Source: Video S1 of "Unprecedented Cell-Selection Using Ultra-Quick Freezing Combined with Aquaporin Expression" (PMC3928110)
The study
The authors work with mammalian cells that do or do not express aquaporin water channels, freeze them very fast (about -120°C/min in liquid nitrogen), thaw them, and test survival and whether freezing can be used to select cells.

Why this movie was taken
It is a functional test of a gene of interest, the endothelin receptor A (ETAR). CHO cells were transiently transfected with ETAR on one plasmid with a second gene (aquaporin-4 in the main text; the video caption says EGFP, so this is unsure) and put through 3 cycles of ultra-quick freezing/thawing. Cells were loaded with Oregon Green 488 BAPTA-1/AM (green, brighter when intracellular calcium rises). Endothelin-1 (10 µM) was added, according to the methods, 60 s into imaging. Single confocal panel, 60x objective; printed clock from about 1 s to 6 min 2 s, 37 frames, about 10 s apart. Scale bar 20 µm (the caption's 320 µm frame size does not fit this bar). A companion movie shows unfrozen cells.

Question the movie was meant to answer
Does intracellular calcium change in these cells when endothelin-1 is added, and if so when and in which cells?

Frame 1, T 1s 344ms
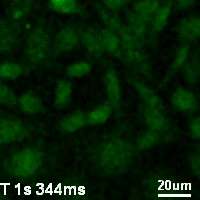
These CHO cells are a test bed for one signalling chain: endothelin-1 binds ETAR, a G-protein-coupled receptor at the plasma membrane. In other work, ETAR acts through Gq and phospholipase C to make IP3, which opens calcium channels in the endoplasmic reticulum; calcium entry can prolong the rise before pumps clear the cytosol. CHO cells are generally used as a host with little endothelin response of their own, so a response should mark cells carrying working transfected receptor. The experiment asks whether cells left after three freeze/thaw cycles still have that chain intact, and how many of them do. Aquaporin, if it was the co-expressed gene, would probably favour survival by speeding water movement across the membrane.

Before endothelin-1, the cells appear to be at rest: most show dim, fairly even Oregon Green BAPTA-1 signal. Because esterases must cleave the AM dye to trap it, its retention suggests these cells have active enzymes and largely intact membranes. Elongated, spread cells lie among rounder ones. A few cells are brighter, including one at the field edge, but a single-wavelength dye cannot separate higher calcium from heavier loading, focus or possible EGFP. Each cell's change from its own baseline will be the real test.

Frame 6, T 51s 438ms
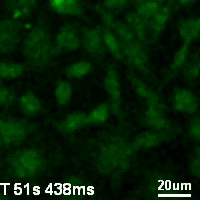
The CHO cells hold a steady resting calcium level through these 50 s, as expected if endothelin-1 is added at about 60 s. Pumps in the plasma membrane and endoplasmic reticulum are probably balancing the slow leak of calcium into the cytosol. No cell shows a rise in Oregon Green BAPTA-1 signal that stands out from frame-to-frame flicker, so there is no sign of sustained spontaneous activity, though spikes shorter than the 10 s sampling could be missed.

The cells also keep their dye, with no progressive dimming or flooding with calcium. That argues against membranes still leaking badly after the three freeze/thaw cycles. The bright cell at the field edge stays bright throughout, which fits heavier loading, EGFP or a chronically high calcium level better than a passing transient. Slight changes in the outlines of the thin, elongated cells are probably small focus shifts. This flat baseline means a later synchronous rise could reasonably be linked to the agonist.

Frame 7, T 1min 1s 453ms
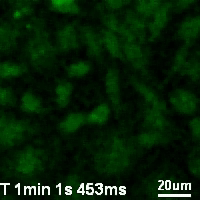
The CHO cells are still at resting calcium at about the moment endothelin-1 should be arriving. No cell brightens in Oregon Green BAPTA-1 beyond its earlier flicker, which is only a few percent in most cells, and the bright cell at the field edge has not risen either. This does not count against working ETAR: the ligand may only just have been added, and it must still mix through the bath, bind, and drive enough IP3 production to open the endoplasmic reticulum stores. In other Gq-coupled systems that takes seconds to tens of seconds.

The cells also keep their places and outlines. Small differences, such as the more evenly filled touching pair or the fainter thin cells, are no larger than those between earlier resting images, so neither contraction nor a disturbance from added liquid is evident. Each cell therefore enters the exposure with a stable baseline of its own, against which even a moderate calcium rise should show.

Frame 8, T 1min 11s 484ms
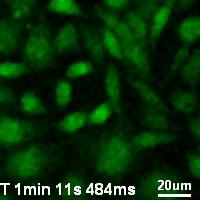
Calcium rises abruptly in most of the CHO cells, within one 10 s sample and about 10 s after the expected endothelin-1 addition. Oregon Green BAPTA-1 signal nearly doubles in the touching pair, the two small oval cells beside it, the broad cells toward the lower field and left edge, and the spindle and round cells at the upper right; about 27 of 36 measurable cells have clearly risen. That speed fits ETAR driving Gq, phospholipase C and IP3, which would empty endoplasmic reticulum stores into the cytosol; calcium entry could also contribute.

The response is a mosaic. The round cell near the right edge and a few other cells stay at their resting level, the small left-edge cell has not yet moved, and the elongated cell right of the pair has risen only about a fifth. Because silent cells lie among responders and no cell shifts, brighter illumination or refocusing cannot readily explain the jump. Uneven receptor expression after transient transfection probably does, with the laggards perhaps carrying less receptor. Sampling is too coarse to show which of the fast cells fired first.

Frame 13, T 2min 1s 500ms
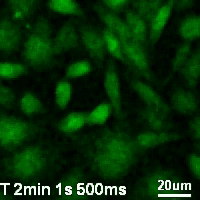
The CHO cells now divide into those that hold their calcium rise and those that are already clearing it. The touching pair, one oval cell and the broad lower cells stay at nearly twice their resting Oregon Green BAPTA-1 signal throughout these 50 s, and the upper-right spindle cell stays slightly above that. In CHO cells with another Gq-coupled receptor, such a plateau needs calcium entry from outside after the stores are released (PMC3599152); the same probably applies here, although a nearly saturated dye would also flatten the trace.

A broad cell above the oval cells behaves differently: it falls from about 1.6 times to 1.2 times its resting level, as expected when pumps clear a transient. Three laggards peak one to two samples after the others: its broad neighbour, the small left-edge cell and the elongated cell right of the pair, each at about 1.6 to 1.8 times rest. The left-edge cell is already almost back to baseline. Late onset followed by decline suggests a weaker drive, perhaps from fewer receptors. The round cell near the right edge remains silent.

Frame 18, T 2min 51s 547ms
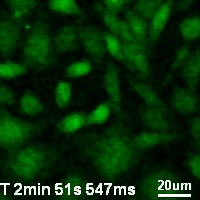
Calcium stays high in most responding CHO cells nearly two minutes after the expected endothelin-1 addition, while a minority keeps clearing it. The touching pair, the oval cells beside it and the broad lower cells hold close to twice their resting Oregon Green BAPTA-1 signal, so calcium entry and removal are probably balanced at a new, higher level. No regular spiking appears on that plateau, though brief oscillations could slip between samples.

The spindle cell above the pair declines from about 1.7 to 1.4 times rest, and the elongated cell to its right from about 1.45 to 1.15. The broad laggard above the oval cells falls in the same way. These cells fade while close neighbours do not, and cells that never responded stay level, so calcium clearance explains the loss better than bleaching or a shift of focus.

ET-1 receptors desensitise through receptor kinases in other work (PMC4397213); faster desensitisation or weaker entry could shorten the response in these cells, but the movie cannot tell which. Retained dye argues against widespread membrane rupture.

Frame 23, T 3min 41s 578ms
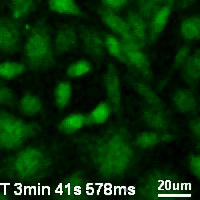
Many CHO cells still hold raised calcium more than two and a half minutes after the expected endothelin-1 addition, while others have nearly finished recovering. The touching pair, the upper oval cell and the broad cell below the pair remain at nearly twice their resting Oregon Green BAPTA-1 signal. The elongated cell right of the pair, the small left-edge cell and two broad cells above the oval cells are within about a tenth of rest; the spindle cell above the pair and the round cell left of the oval cells are following more slowly.

Neighbours under the same bath have thus taken different courses, which points to differences inside the cells, such as receptor number, calcium entry or pump activity, more than to ligand supply. In arterial smooth muscle, ET-1 gives a transient of about three minutes and then a smaller, long-lasting elevation (PMC3471877); here those two patterns appear largely in separate cells. The recovering cells keep enough dye to match their starting signal, so their membranes have stayed sealed and their pumps probably work after three freeze/thaw cycles.

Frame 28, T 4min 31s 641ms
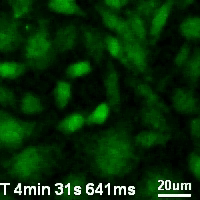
The calcium plateau persists in many CHO cells about three and a half minutes after endothelin-1 should have arrived. The touching pair, the upper oval cell and the broad cells in the lower field and at the left edge still show nearly twice their resting Oregon Green BAPTA-1 signal, with no spiking. Such steadiness needs continued drive: in arteries, ET-1 leaves ETAR so slowly that its effects persist after washout (PMC2879375), and a 10 µM dose should keep any free receptor occupied. Prolonged store depletion and calcium entry are therefore a likely basis, though dye saturation could hide a slow decline.

The spindle cell above the pair and the round cell left of the oval cells have continued toward rest, now about 1.1 to 1.2 times baseline. An intermediate group, including the lower oval cell and the round cell at the upper right, is sagging slowly rather than holding or collapsing. Recovery therefore looks graded across the population, as uneven receptor expression could produce. The unchanged silent cells argue against bleaching as the cause of the sag.

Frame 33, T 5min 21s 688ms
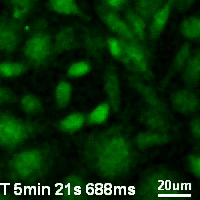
The CHO cells now show a settled mosaic more than four minutes after the expected endothelin-1 addition. The touching pair, the upper oval cell and the broad lower and left-edge cells keep calcium high, most near twice their resting Oregon Green BAPTA-1 signal. The lower oval cell, the round cell at the upper right and the bright cell at the field edge continue a slow decline. The elongated cell right of the pair, the small left-edge cell and the two broad cells above the oval cells stay near rest, without a second rise.

Sustained elevation is what store-operated entry would produce if ETAR keeps the endoplasmic reticulum partly empty, but the movie does not separate that from receptor-operated entry. Removing external calcium should collapse the plateau if either is responsible.

That silent, recovering and sustained cells sit side by side fits transient transfection, in which plasmid dose varies from cell to cell. Thin processes near the right edge come in and out of view while their cells stay at baseline, so they give no sign of a calcium signal.

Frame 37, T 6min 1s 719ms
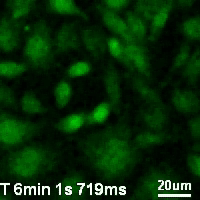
The movie ends with calcium still raised in about half of the CHO cells, five minutes after endothelin-1 should have arrived. The touching pair, the upper oval cell and the broad lower and left-edge cells remain well above rest, several at nearly twice their starting Oregon Green BAPTA-1 signal; the upper-right spindle cell and lower oval cell have sagged to about 1.6 times. The spindle cell above the pair and the round cell left of the oval cells are back within about a tenth of rest.

Over the whole movie, about 30 of 36 measurable cells responded. Seven rose and almost recovered, six declined partway, and 17 kept most of their rise; six never moved. Any calcium-insensitive EGFP in transfected cells would make these fold changes underestimates.

In the unfrozen companion movie, none of 43 cells shows a comparable rise at any time. If endothelin-1 was added there in the same way, the cells left after three freeze/thaw cycles are strongly enriched for working receptor, as expected if a co-expressed aquaporin let transfected cells survive. One field per condition cannot exclude a failed addition.

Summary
Endothelin-1 should activate ETAR at the membrane, then Gq, phospholipase C and IP3, which releases stored calcium; calcium entry can sustain the rise while pumps oppose it. Until 1 min 1 s, the CHO cells held a steady resting Oregon Green BAPTA-1 signal. By 1 min 11 s, about 10 s after the expected addition, most had jumped, many to nearly twice their resting level, and a few laggards followed within another 10 to 20 s.

The cells then diverged. Of 36 measurable cells, about 17 kept most of their rise to the end, six declined partway, seven returned close to rest with half-recovery about 40 to 150 s after their peak, and six never responded. No regular oscillations appeared. Silent cells stayed level among bright ones, so illumination, bleaching or refocusing cannot readily explain the response. Retained dye and the recovery of some cells suggest sealed membranes and working calcium clearance after three freeze/thaw cycles.

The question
Yes: calcium rises in about 30 of 36 cells from 1 min 11 s, soon after the expected addition, and stays high to the end in about half of all cells. The touching pair, the upper oval cell and the broad lower and left-edge cells show the lasting rise best. The spindle cell above the pair and the elongated cell to its right rise and recover; the round cell near the right edge stays silent. In the unfrozen companion movie, none of 43 cells shows a comparable rise. If the ligand was added in the same way, this supports freezing having enriched cells with working receptor. The movies show no addition mark, receptor label or antagonist, so they do not prove that ETAR caused the rise, and there is only one field per condition.

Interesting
1. Many cells hold a plateau for nearly five minutes. In CHO cells with a muscarinic receptor, a similar plateau depends on external calcium (PMC3599152), and ET-1 binds ETAR almost irreversibly (PMC2879375), so lasting entry is likely; dye saturation could flatten the trace. High confidence in the plateau, moderate in its cause. Test by removing external calcium or blocking entry channels, with a ratiometric dye.

2. Response timing and duration seem linked: the three cells that rise about 10 s late (a broad cell above the oval cells, the small left-edge cell and the elongated cell right of the pair) all recover almost fully. Fewer receptors could give both a slower start and a shorter signal, although some early responders also recover. Moderate confidence in the pattern, low in the cause. Test with tagged ETAR, faster imaging and graded endothelin-1 doses.

3. The bright cell at the top edge shows a thin process that becomes clearer during the last 80 s or so, even as the cell body dims. It might be extending a protrusion, but a faint trace is already visible before the calcium rise and focus could reveal an existing one. Low confidence. Test with a membrane label, z-stacks and an ETAR antagonist.

